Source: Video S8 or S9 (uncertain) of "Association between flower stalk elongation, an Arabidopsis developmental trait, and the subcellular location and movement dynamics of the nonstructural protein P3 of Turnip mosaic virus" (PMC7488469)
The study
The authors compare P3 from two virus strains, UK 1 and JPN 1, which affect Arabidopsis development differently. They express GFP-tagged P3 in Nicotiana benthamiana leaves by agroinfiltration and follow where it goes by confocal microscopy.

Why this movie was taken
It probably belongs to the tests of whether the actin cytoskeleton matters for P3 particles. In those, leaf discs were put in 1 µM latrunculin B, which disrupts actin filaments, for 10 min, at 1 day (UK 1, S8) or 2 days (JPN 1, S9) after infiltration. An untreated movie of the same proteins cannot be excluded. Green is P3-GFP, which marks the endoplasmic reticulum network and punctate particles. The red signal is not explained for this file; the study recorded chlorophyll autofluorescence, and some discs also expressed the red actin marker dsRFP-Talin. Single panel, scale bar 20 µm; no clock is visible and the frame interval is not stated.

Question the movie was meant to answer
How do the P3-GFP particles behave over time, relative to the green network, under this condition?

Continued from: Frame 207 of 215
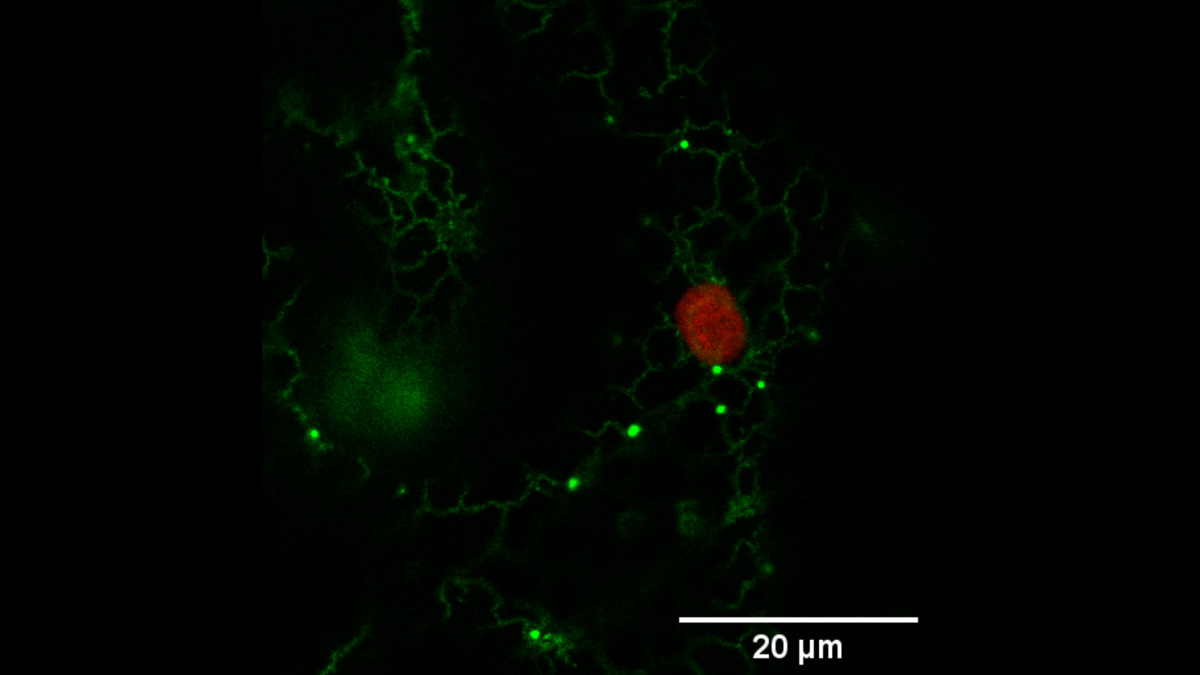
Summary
In these *N. benthamiana* leaf cells, P3-GFP marks the cortical ER and gathers in particles on its tubules, at junctions or at tubule ends. No clock is given. The file holds only 36 different images, each repeated for several frames, so frame numbers give order, not fine timing.

From frame 1 to frame 207 most particles stayed at their ER sites, including the one nearest the upper junctions and one of the two strand particles. Others moved slowly. The second strand particle shifted about 1 µm, mainly in frames 57–87, and one in the lowest dense ER patch about 0.9 µm, mostly by frame 117. Two moved about 2 µm: the particle beside the chloroplast, along its edge in a few steps (near frame 87 and in frames 160–177) with small reversals, and one across the vacuole-like gap, which crept along a small ER loop, mainly in frames 100–125.

The ER kept most of its polygons while tubules bent, one bridged a 2 µm gap by frame 5, and small loops opened and closed. One particle repeatedly blurred and sharpened beside a ring, probably by moving in depth. The particles thus behave as ER-held structures, with local membrane motion rarely carrying them far.

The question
The movie answers this partly. P3 particles stay with the ER, wobble and sometimes creep, but none makes a sustained long-distance run: none moved 2 µm within five successive images. In another movie from the same paper, also unlabelled, many particles did, in nearly straight runs of up to several micrometres. Image intervals are unknown for both, so speeds cannot be compared. The two 2 µm shifts here may reflect residual pulling.

This fits weakened actin-myosin transport, as expected with latrunculin B, which in other work stops organelle movement and leaves small oscillations of the ER (PMC4033215, PMC7094074). The movie cannot establish that cause: treatment and interval are uncertain, no actin filaments are visible, and no untreated cell is shown. Strain matters too, because the same group describes P3 streaming with the ER much faster for UK 1 than for JPN 1 (PMC8531753), so an untreated JPN 1 cell might also look slow.

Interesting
1. The particle beside the chloroplast slid about 2 µm along its edge while the chloroplast shifted only about 0.4 µm. P3 may sit on ER that touches the chloroplast envelope, where its anchorage can slip; contacts between ER and plastids are known in other plants (PMC10726010). The movement is clear; the contact is a guess. Imaging an envelope marker and an ER marker in three dimensions would test it.

2. One particle kept returning to a hollow ring about 2 µm across, and a fainter ring lay nearby. P3 may associate with a small organelle or a rounded ER membrane. The repeated association is moderately sure; the ring's identity is unknown. Fast z-stacks with peroxisome, tonoplast and ER markers, then electron microscopy, could identify it.

3. One strand particle stayed within about 0.2 µm throughout while ER tubules behind it looped and reopened. It may sit at a fixed site, such as an ER–plasma membrane contact. The stillness is clear, the cause speculative. Co-imaging VAP27 or SYT1, and tracking particles after those proteins are depleted, would test this.

